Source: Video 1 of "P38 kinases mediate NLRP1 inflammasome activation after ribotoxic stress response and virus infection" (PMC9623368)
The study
The authors ask which stress signals make the human inflammasome sensor NLRP1 assemble inflammasomes, and through which signalling steps, using reporter cell lines including immortalised human N/TERT-1 keratinocytes. When an inflammasome forms, the adaptor ASC gathers into a large speck in the cell.

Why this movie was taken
It is the DMSO (solvent only) condition of a live-imaging set in which other movies show cells given drugs. The N/TERT-1 cells express C1C-EGFP (green), the caspase-1 CARD fused to EGFP, a reporter that is recruited to ASC specks. Propidium iodide (PI, red) in the medium stains the DNA of cells whose plasma membrane is permeable. Phase contrast is in grayscale. Single panel, wide-field microscope, 20x objective, one image every 20 min for 20 h at 37°C; the printed clock is time after treatment in hh:mm. Playback is 7 frames per second. No scale bar is visible.

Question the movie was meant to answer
Over 20 h in solvent alone, what happens to the distribution of the green reporter, to PI staining, and to the cells' shape and behaviour?

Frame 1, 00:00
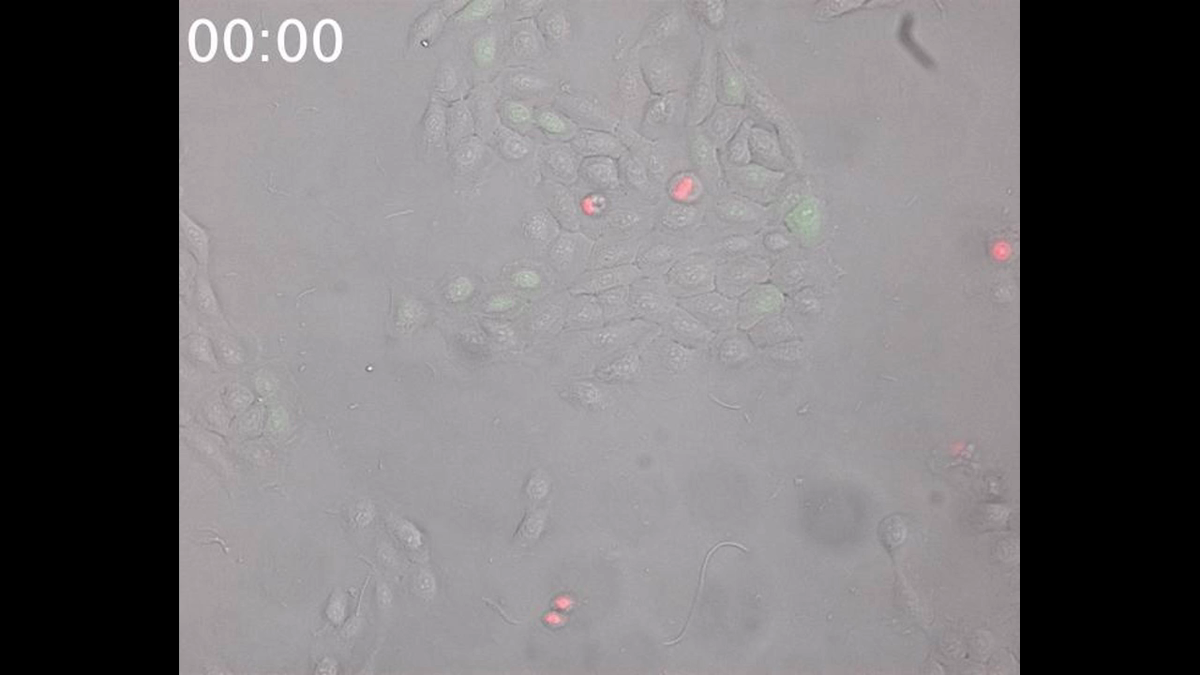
These human keratinocytes carry their inflammasome machinery at rest, and the film asks whether it stays that way in solvent alone. NLRP1 is a sensor normally held inactive. From other work, when stress or protease activity frees its C-terminal UPA-CARD fragment, that fragment oligomerises and nucleates ASC into a single large speck. The speck recruits caspase-1, which matures IL-1β and cleaves gasdermin D, and the gasdermin D pores lead to membrane rupture. C1C-EGFP reports the speck step by collapsing from diffuse signal to a bright dot, and PI reports loss of membrane integrity, whatever killed the cell.

At time zero the living cells look unactivated. C1C-EGFP is spread through the cell body, often stronger over the nucleus, and I see no clear compact speck. Its level varies widely between neighbours, probably from uneven transgene expression, so weak expressors could hide a speck. The cells lie flat with distinct nuclei and nucleoli, packed edge to edge in an epithelial island, with smaller groups and some elongated single cells around open substrate they could migrate or divide into. A handful of rounded or fragmented cells already hold PI-stained DNA; they died before filming, so they set the baseline rather than showing a solvent effect.

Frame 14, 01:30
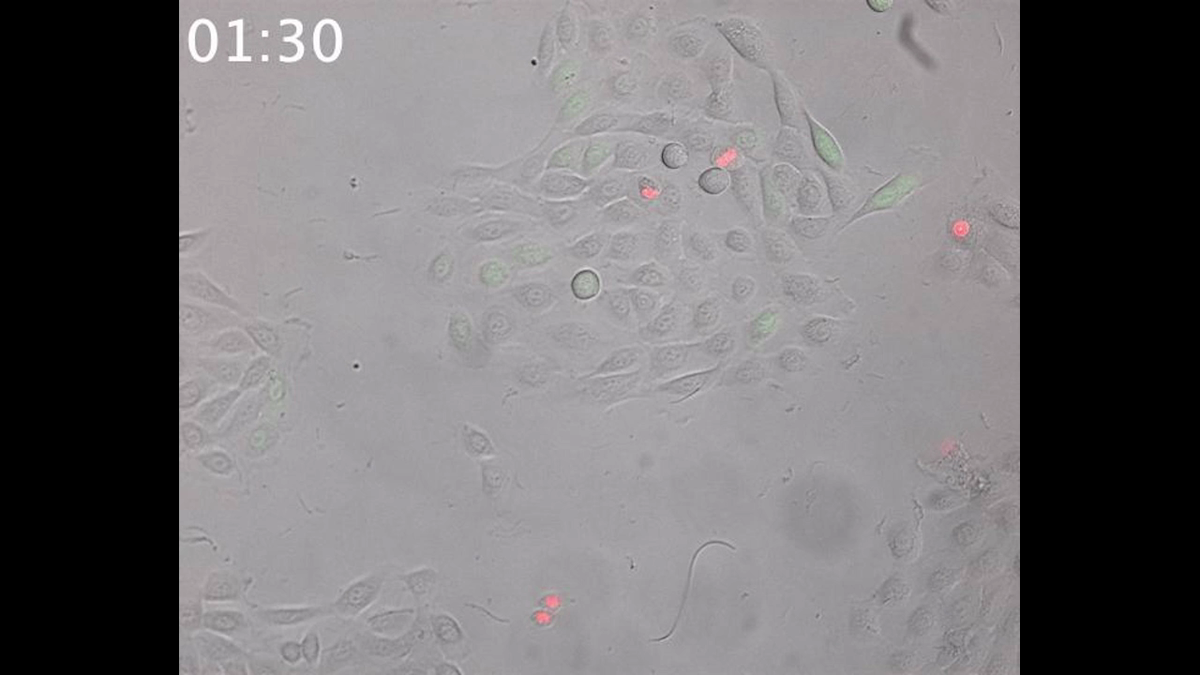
In solvent alone the keratinocytes are migrating and cycling, with no sign of inflammasome activation. C1C-EGFP stays diffuse in the cells I can follow. The strong expressor at the island's edge flattens, stretches into a spindle with a leading protrusion and moves outward, probably by Rac- and actin-driven spreading into free substrate. Cells elsewhere also shift and extend thin lamellae, so the groups are rearranging.

Three cells in the island have become smooth, bright-edged spheres by 01:30. They exclude PI and show neither blebbing nor a speck, so I read them as mitotic rounding, in which cells loosen adhesions and raise cortical tension and internal pressure. A sphere in the lower group, round at 01:00 and 01:10, supports this: a small touching pair now sits in its place, probably its daughters.

No new PI-positive cells appear; the original dead remnants persist, some carried along by moving neighbours. The printed clock steps are shorter than the stated 20 min, so speeds are uncertain.

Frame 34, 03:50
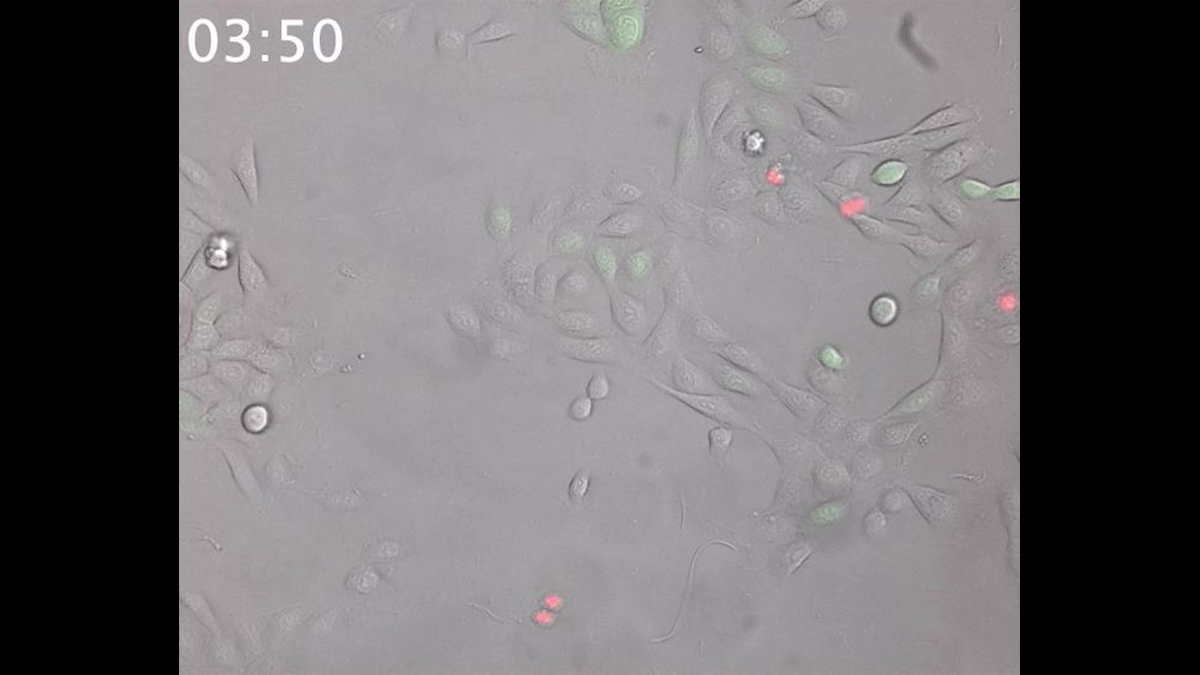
The keratinocytes enter a burst of division in solvent, which argues against inflammasome activation. All three earlier spheres become touching pairs by 02:10. Rounding then spreads across the field: a lone spindle cell below the island is round by 02:30 and a pair by 03:00, and at 03:20 about ten cells are spheres or fresh doublets at once. Three C1C-EGFP-positive cells divide too, pairing at about 02:10, 03:10 and 03:20, and both daughters of each are labelled, as expected if diffuse protein is shared. Rounding piles the reporter into a thicker cell, so these spheres brighten without forming a speck.

Several pairs turn knobbly one or two images after they appear. They exclude PI, and the lone cell's daughters are smooth again by 03:30, so the blebbing is most likely mitotic exit; in other cells the poles lose actomyosin cortex in anaphase (PMC8490981). A few are still knobbly at 03:50, so their outcome is not yet shown.

Meanwhile the island loosens, and cells stream outward in chains of spindles, opening a gap within it. This suggests that cell-cell contacts are remodelling while actin-driven motility continues. I see no speck or new PI-positive cell.

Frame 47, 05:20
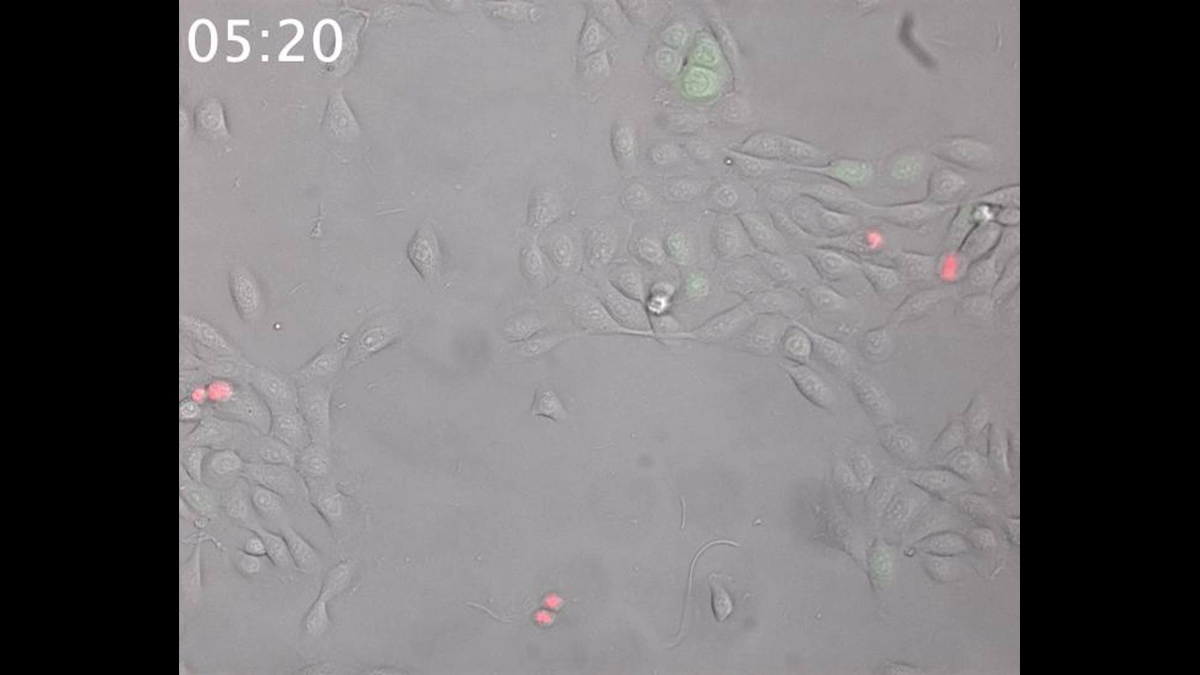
The keratinocytes remain healthy and proliferative in solvent, and their blebbing resolves as mitotic exit. The PI-negative sphere in the gap splits into two by 04:10, and both daughters are flattening and elongating by 04:40, as cells do when they rebuild adhesions after cytokinesis. A sphere within the island also becomes paired by 05:00.

The compact C1C-EGFP-positive cell noted earlier respreads from 04:00. The pale, knobbly daughter beside a PI-positive remnant is still granular at 04:00, but by 04:10 two flat, PI-negative cells lie in its place, so it most likely respread rather than died. Near the outer edge, another reporter-positive cell rounds at 04:00 and is a doublet by 04:20. A larger sphere next to it becomes irregular at 05:00 and is two spheres by 05:10, so that distortion was cytokinesis.

Migrating cells largely fill the gap, while the lower group pushes into open substrate. Two PI-positive remnants come into view with the cells at one field edge and one leaves at the other, so the changed count does not show new death. C1C-EGFP stays diffuse or perinuclear, with no clear speck.

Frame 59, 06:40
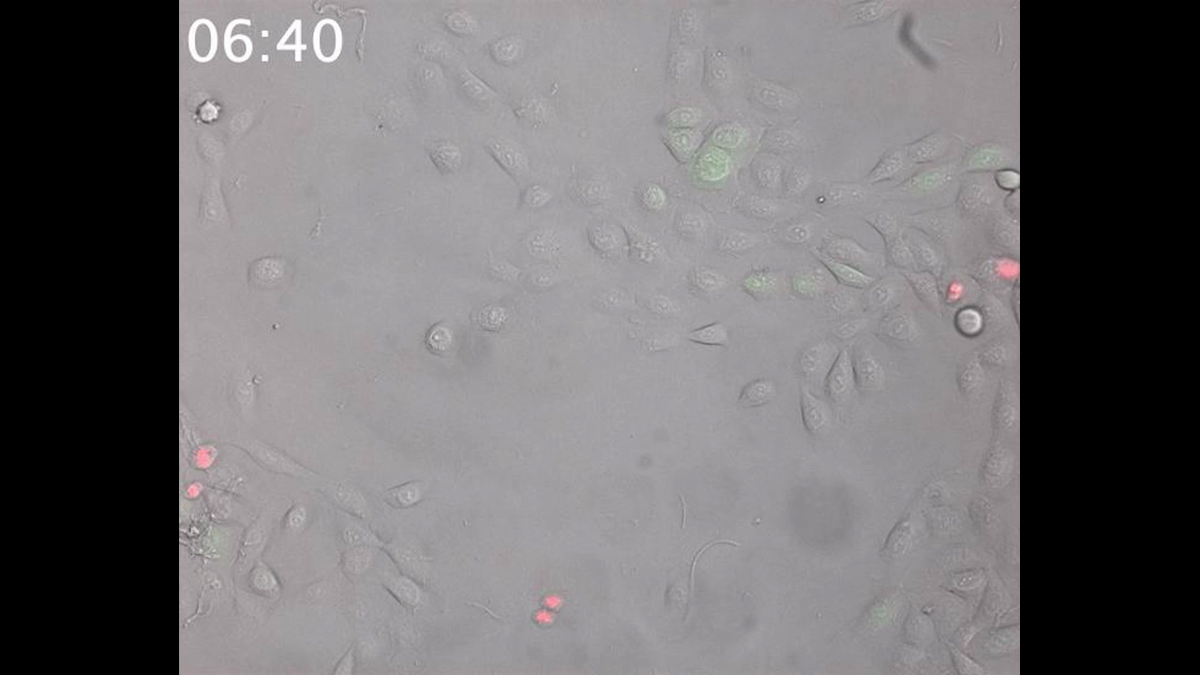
The keratinocytes keep dividing and migrating in solvent, and blebbing again looks like part of mitotic exit. In the island, one daughter of the 05:00 division is knobbly from 05:20 to 05:40 while its sister is already flattening; it is a smooth PI-negative sphere by 05:50, and only flat cells lie there at 06:00. A C1C-EGFP-positive cell at the far edge is a blebbing doublet at 06:30 and smoother by 06:40, as expected when cortical tension is released around cytokinesis. Not every rounding is a division: another island cell rounds at 06:00, flattens by 06:20-06:30 and then lies beside a C1C-EGFP-positive neighbour that was already there, so I see no daughters.

An isolated cell, round from 06:10, turns knobbly only at 06:40. It excludes PI, so early apoptosis remains possible.

The island spreads into looser groups, suggesting that motility is outpacing stable cell-cell adhesion. The lower group drags ragged, PI-negative debris into view by 06:40. Six PI-positive remnants persist, several carried by neighbours, with no convincing new one. C1C-EGFP remains diffuse or faintly granular, without a single dominant speck.

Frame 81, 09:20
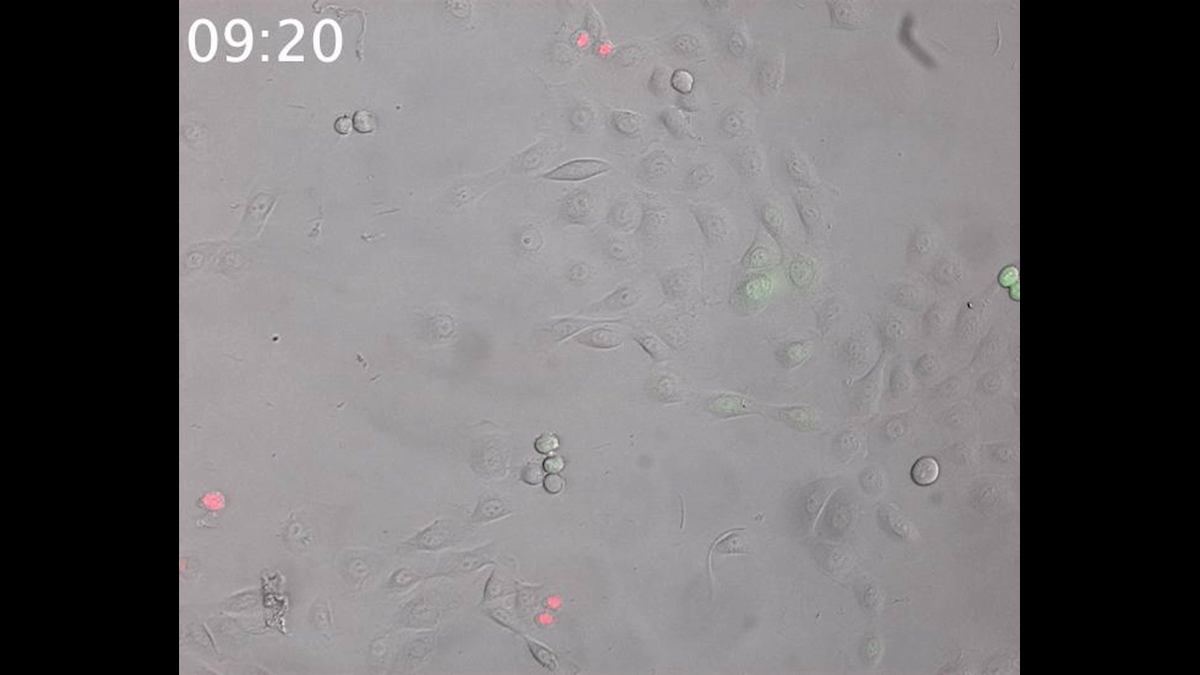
The keratinocytes keep dividing and migrating in solvent, and C1C-EGFP shows no inflammasome assembly. A C1C-EGFP-positive cell near the outer edge is a bright sphere at 07:00, a doublet at 07:10 and two flat, dimmer cells by 07:30, so its brightness came from rounding and reversed at mitotic exit. The isolated knobbly cell is smoother by 07:00, with only flat, PI-negative cells there by 07:10, which favours respreading over death. Spheres in the lower group become pairs by 07:40-07:50, and an unlabelled sphere at 08:00 gives way to two narrow neighbours by 08:30.

Chains from the island and the lower group meet by 08:50, suggesting that motile cells form contacts despite the loose monolayer. Two adjacent cells in this bridge then round up, and by 09:20 it has parted around their four small daughters, two of them C1C-EGFP-positive. An outlying chain's leading spindle retracts by 08:50, is a sphere at 09:00 and a pair at 09:20, so division interrupts migration.

The two PI-positive bodies at the island's upper edge come in from outside the view at 08:40, probably with moving cells; others leave, so no death is clearly seen. The debris stays with the lower group.

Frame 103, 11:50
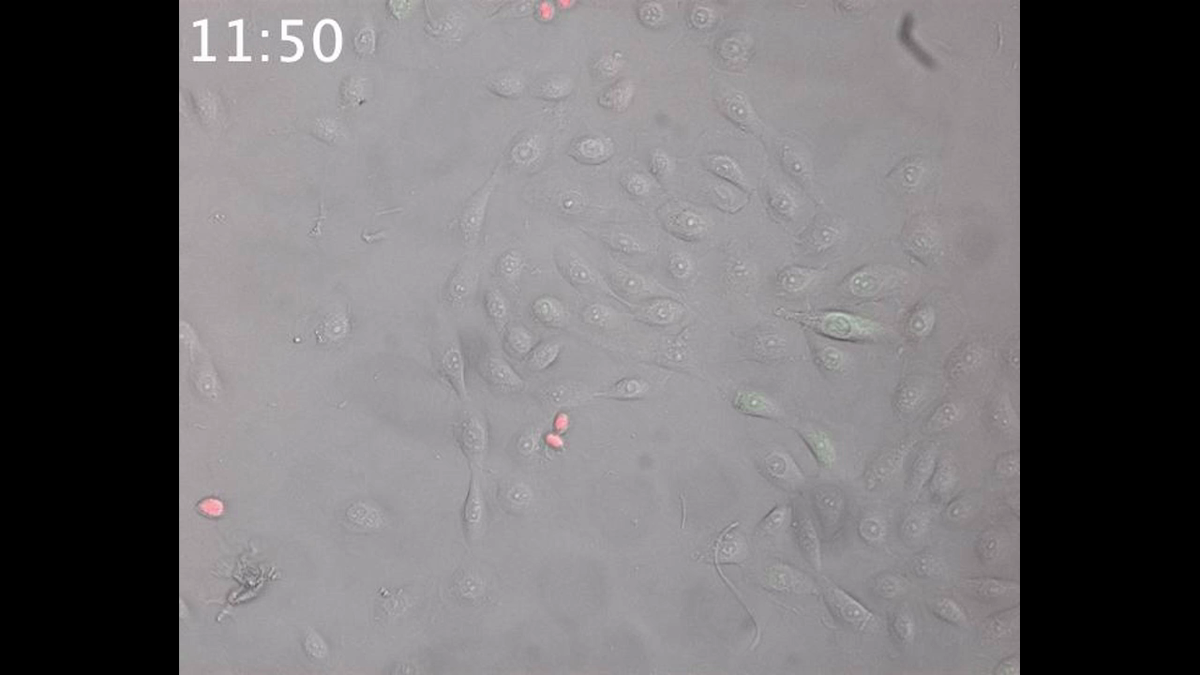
The keratinocytes finish a burst of divisions and return to collective migration in solvent, with no inflammasome assembly visible. The four spheres in the bridge flatten by 09:40 and are spreading as spindles by 10:00. The outlying pair respreads too, and the large sphere nearer the outer edge splits by 09:40. A spindle at the island's edge is round by 09:30 and two narrow cells by 10:00.

The lower group then moves up and merges with the island, leaving much of its old substrate bare. A chain of spindles lines the merged margin by 11:50, so contacts probably help guide migration. The long-stationary PI-positive pair starts to travel with these cells after 10:00, so it is not a new death. A cell in the outer group likewise drags the long curved fibre that had lain on the substrate since the start, so cell traction moves loose material.

A later isolated sphere becomes an unequal doublet at 10:50, a single blebbing body at 11:00-11:20 and a flat, PI-negative cell by 11:30. It survived, but a second daughter is not clear, so cytokinesis may have failed. C1C-EGFP stays diffuse and perinuclear. The bright nuclear dots at 11:00 and 11:50 are nucleoli brightened by a focus shift, not specks.

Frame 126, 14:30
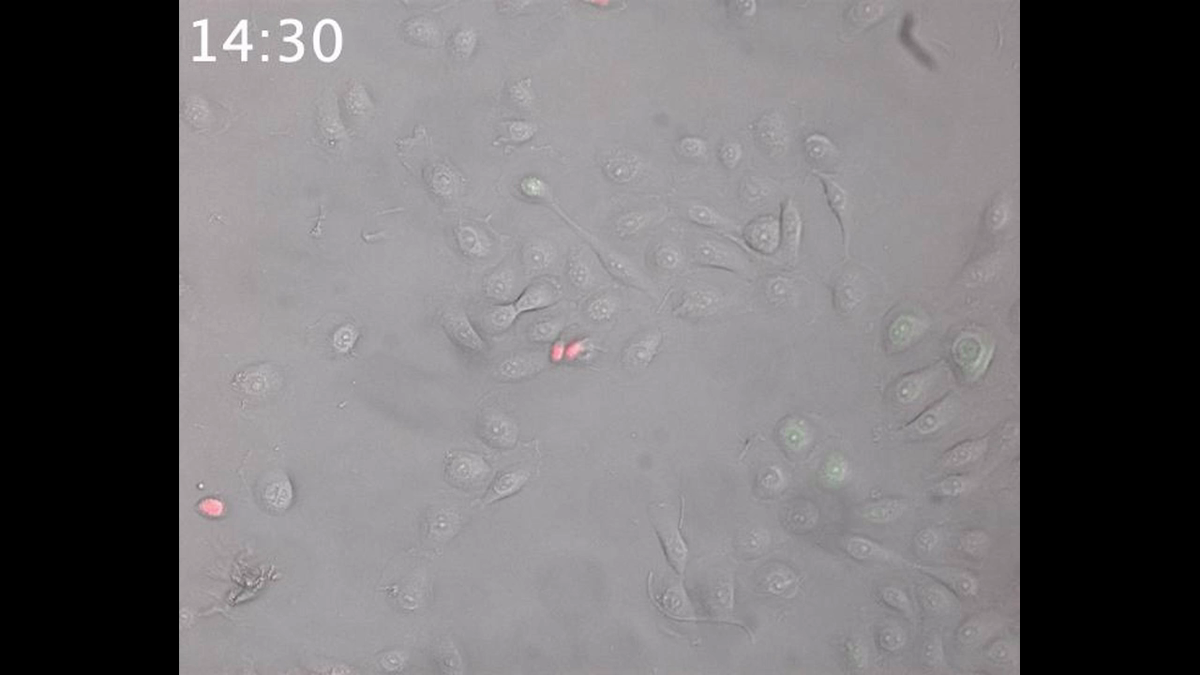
The keratinocytes stay motile and intact in solvent, but cell-cell links are now giving way. The spindles joining the island to the C1C-EGFP-positive cells beyond it pull apart by 12:50, and the two groups separate across bare substrate by 14:30. Actin-driven traction probably outpaces junction building here. Within the island, contacts still form: one cell curves around a larger neighbour at 13:30, then narrows against its side. I see no clear mitotic rounding, so the earlier burst of divisions has eased.

The strong C1C-EGFP spindle spreads into a broad, flat cell as it moves outward. At the island's edge, a faint reporter-positive cell compacts and brightens from 13:00. The long process that reaches it at 14:30 belongs to a neighbouring spindle, whose tip lies separate from the compact cell at 14:10-14:20. The compact cell excludes PI; compaction could explain its brightness, but a small speck cannot be excluded.

In the reporter-positive pair, the nuclear dots turn from dark to bright as focus changes, supporting nucleoli rather than specks. The PI-positive pair inside the island moves with a live cell, with no clear new PI-positive death.

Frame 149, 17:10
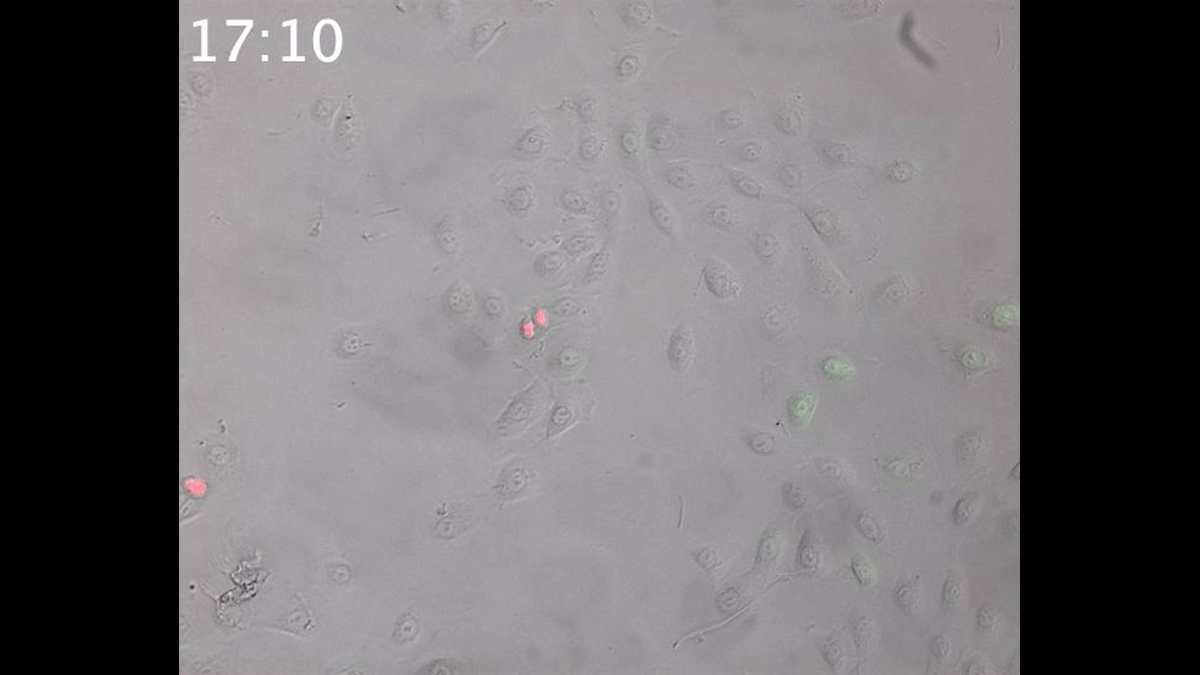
The keratinocytes remain motile and intact in solvent, and the one cell that might have held a speck now looks unactivated. The compact C1C-EGFP-positive cell at the island's edge has spread by 15:00 with dimmer, diffuse reporter, then joins the other cells as an elongated body, still faintly labelled at 17:10. Compaction therefore explains its earlier brightness, whereas an ASC speck would be expected to persist as a dot.

Cells keep switching between contracted and spread shapes, probably through cycles of actomyosin contraction and adhesion turnover. One cell below the island becomes a compact lens at 15:50 and is flat again by 16:20, without dividing. The large cell hugged by a neighbour narrows again after 16:30 as that neighbour slides off its side. The sharp curved strand in the lower group is not a cell tail: it is the loose fibre that lay on the substrate at the start, now dragged along by these cells.

The C1C-EGFP-positive pair moves toward the island, loosely linked at most. A cell at the field edge is round at 15:00-15:20 and a doublet at 15:30, so it is probably dividing. The PI-positive pair travels with live cells, and I see no new PI-positive death.

